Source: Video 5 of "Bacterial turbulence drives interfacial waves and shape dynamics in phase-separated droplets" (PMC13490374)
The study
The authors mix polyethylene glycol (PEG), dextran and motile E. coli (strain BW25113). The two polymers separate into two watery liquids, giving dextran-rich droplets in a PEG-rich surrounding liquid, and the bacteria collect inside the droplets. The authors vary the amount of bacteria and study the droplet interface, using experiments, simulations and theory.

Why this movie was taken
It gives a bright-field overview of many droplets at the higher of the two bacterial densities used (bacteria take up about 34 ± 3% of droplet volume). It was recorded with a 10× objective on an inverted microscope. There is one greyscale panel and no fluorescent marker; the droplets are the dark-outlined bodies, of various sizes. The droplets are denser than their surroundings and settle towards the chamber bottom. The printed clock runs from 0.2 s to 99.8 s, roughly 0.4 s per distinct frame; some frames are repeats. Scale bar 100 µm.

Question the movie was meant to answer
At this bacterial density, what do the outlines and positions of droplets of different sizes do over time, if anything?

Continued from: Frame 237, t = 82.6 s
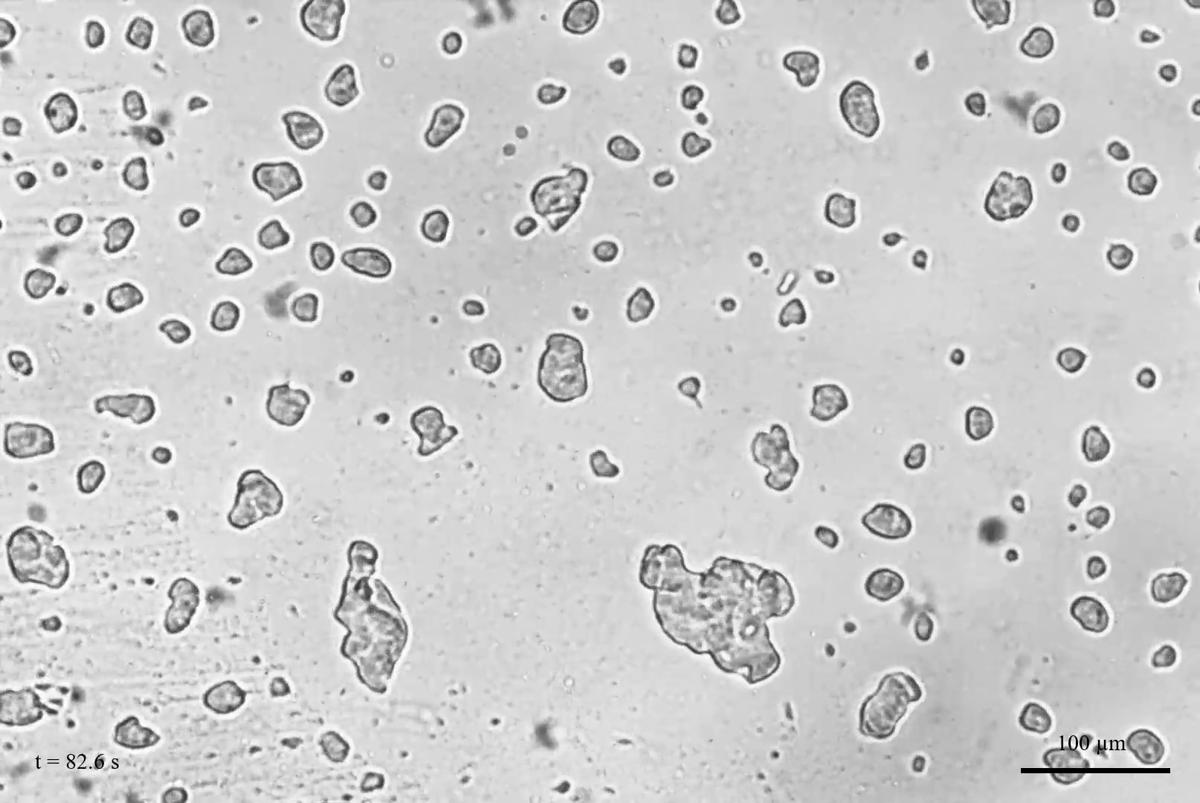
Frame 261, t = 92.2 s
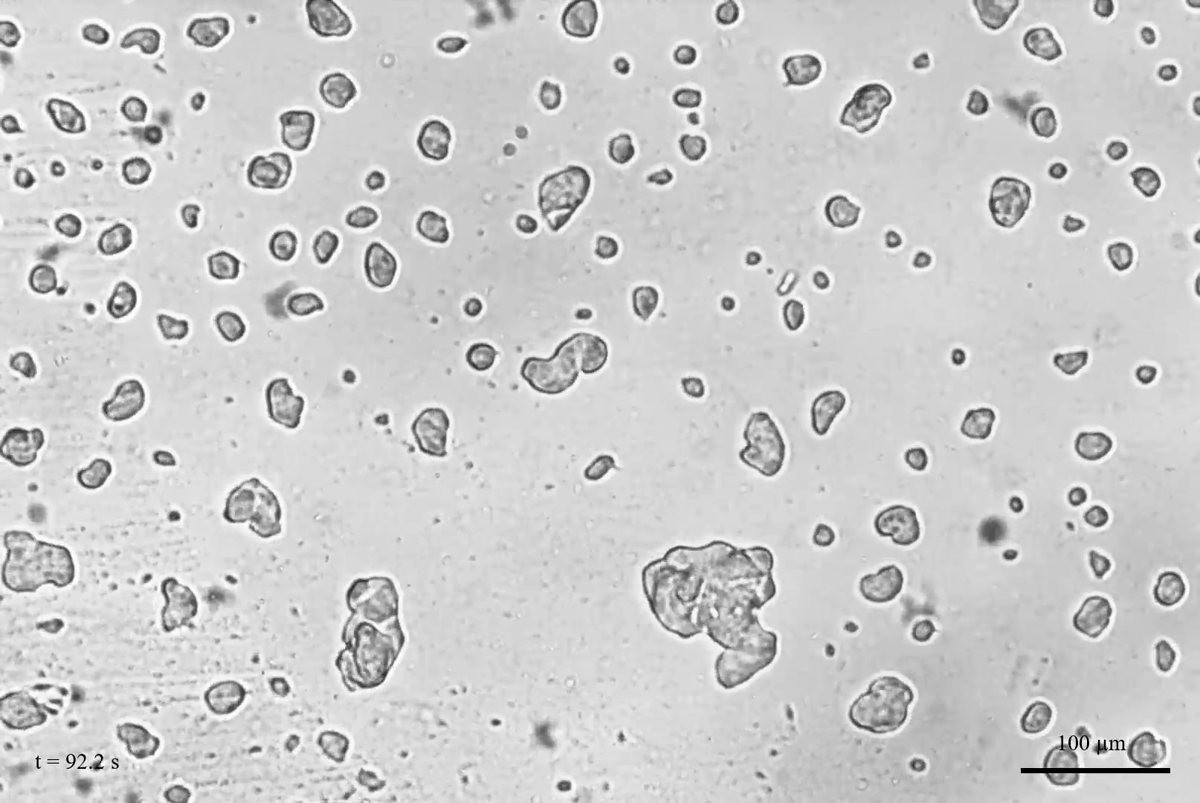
The bacteria and interfacial tension run the large assembly through another arm cycle. One lobe extends a bulb-ended arm by 85.8 s, which looks like a wedge on a narrow junction at 87.4 s. The arm then folds onto the body as a sharply outlined lobe at 89 s and is largely incorporated by 90.6 s, as expected if tension draws liquid back once outward pushing fades. No lobe is released, but the withdrawing head leaves a ragged fragment a few micrometres across at 84.2 s, which looks separate by about 87 s until the body covers it near 89 s. A lower arm then bends into a foot. Bright seams and spots crowd the interior by 92.2 s, probably PEG-rich liquid caught between folds.

The spindle bends, then stacks into overlapping lobes by 87.4 s, and shortens from about 100 to 75-80 µm by the end. A seam then crosses it, so brief separation remains possible.

The central droplet compacts at 87.4 s, then stretches into a bent dumbbell. Fine tails break instead of returning. A neighbouring mid-sized droplet draws out a tail of roughly 20 µm that thins into beads and is left behind by about 91 s, and the 12 µm droplet's tail parts from it at about 84 s. Meanwhile the smallest droplets still barely travel.

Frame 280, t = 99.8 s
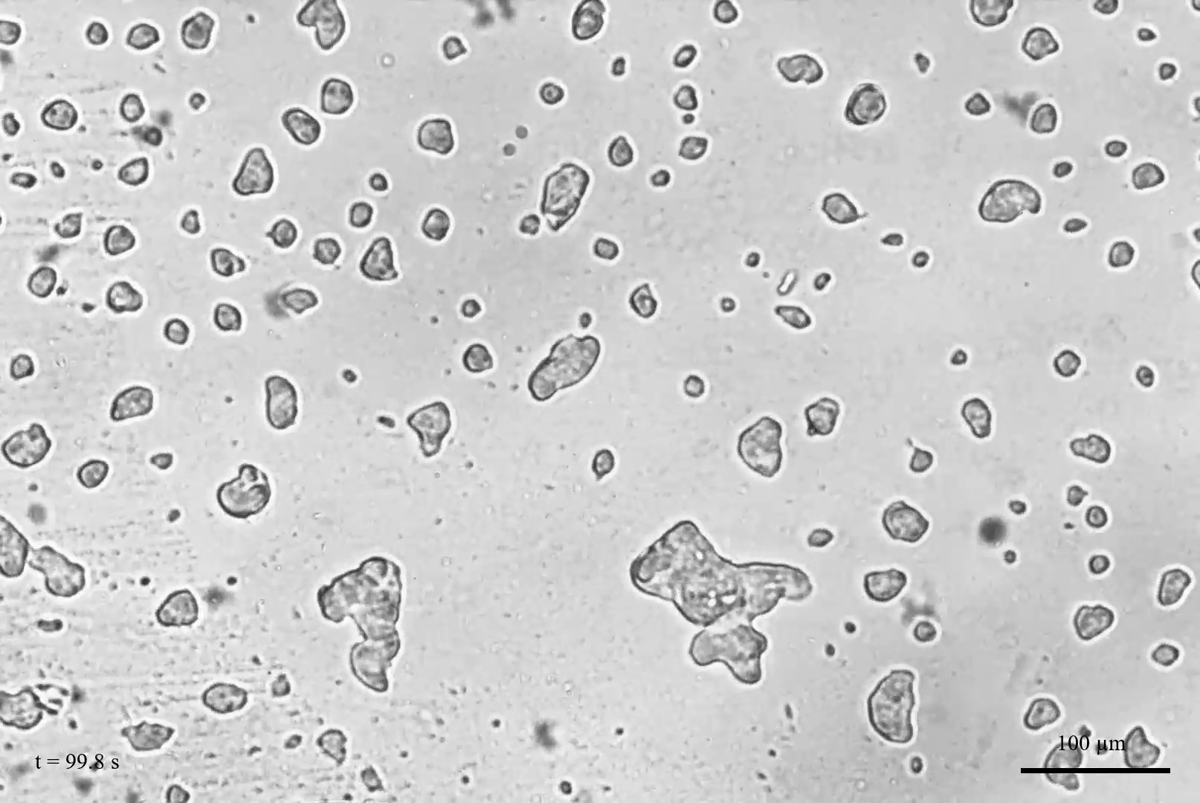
The bacteria are still deforming the droplets at the end, with no sign of settling toward spheres. The large assembly stretches into a tapered wedge by 94.6 s, parts into two masses on a narrow junction by 96.2 s, then ends with a side arm and a lower lobe behind a bright seam. Bright spots persist in the main mass, fitting trapped PEG-rich pockets. The former spindle pinches at its seam, then reads as one continuous arch by 98.6 s, so any separation was brief or only a fold.

The central droplet folds at 96.2 s and reopens into a smooth rod. A droplet at the edge of view bends and thins into two bodies at a point contact, possibly dividing, but the movie ends first.

Across 100 s, large droplets branch, fold and reconnect, while the smallest mostly flex; centres barely travel. Competition between collective pushing and very low tension remains the likeliest explanation, though this movie has no non-motile control. The hooked tail persists.

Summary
Motile E. coli, confined at about one-third of droplet volume, appear to push the PEG-dextran interface outward while very low interfacial tension (about 1-100 µN/m in such polymer mixtures, PMC6465328) pulls it back. Groups of cells probably drive the broad lobes and arms; one or a few could draw out the fine tails, as E. coli do with membrane tubes in lipid vesicles (PMC9407364). Droplets were already irregular at 0.2 s and kept redrawing their outlines, often within about a second, until 99.8 s. A mid-sized droplet stretched into two beads at 23.8 s and was compact again by 27 s. The largest assembly repeatedly extended, folded and withdrew its arms, reaching about 160 µm at 45.4 s and returning to about 110 µm by 50.2 s. Its neighbour showed a gap at 9.4 s, partners swapping a lobe, and a seam at 75.4 s that vanished by 76.6 s. I first read internal outlines as unfused droplets, but from 34 s folding within one droplet explained many. Lasting division of a droplet was never clearly established. Fine filaments did break off: at about 7, 31, 41, 48, 63, 84 and 91 s a thread, or its end, parted from its droplet and was left as beads or fading fragments.

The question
The movie answers the descriptive question clearly. Outlines fluctuate persistently and reversibly at nearly all sizes, while positions change little: over 100 s the typical net shift is about a quarter of a droplet's own diameter. The largest bodies branch, fold and reconnect; mid-sized droplets become lobed, rod-like or dumbbell-shaped; the smallest mostly flex, with occasional crescents and fine tails. Elongation fluctuates by similar amounts in droplets of 10-24 µm, but its memory lengthens with size, from under a second below 18 µm to about 1.5 s above 28 µm, and deep concavities are mainly a large-droplet feature. Fluctuations are as strong in the last third as in the first. The mechanism is answered only partly. This movie has no control, but in the study's confocal movies bacteria-free droplets stay round (Video 1) and lower-density ones are nearly round (Videos 1 and 2), which ties the distortion to bacterial density; a non-motile control is still needed to tie it to swimming. Overlap in depth obscures fusion and separation.

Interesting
1. Bright spots inside the large assembly, visible on and off from the first seconds, clear at 70.6 s and present again at 99.8 s, could be PEG-rich liquid trapped by folding. If so, bacteria carry outside liquid into the droplet. Confidence: moderate. Test with labelled PEG and fast confocal imaging.

2. Thick necks often refill instead of breaking (two-bead droplet, 24-27 s; large assembly's bulb, 45-49 s), whereas micrometre-thin filaments commonly bead and break. Swimmers re-entering a neck may delay pinch-off until it is too thin to hold cells. Confidence: high for both outcomes, low for the cause. Test by tracking fluorescent cells through necks and filaments and stopping flagellar motors mid-stretch, for example with light-controlled motility.

3. One droplet keeps its hooked tail, in the same place, for the whole movie while its body reshapes; the other tails break off or shorten within about ten seconds. The tail may be pinned to the floor, or held by a stuck cell or debris. Confidence: high for persistence, low for the cause. Test with side-view imaging, labelled cells and a differently coated floor.

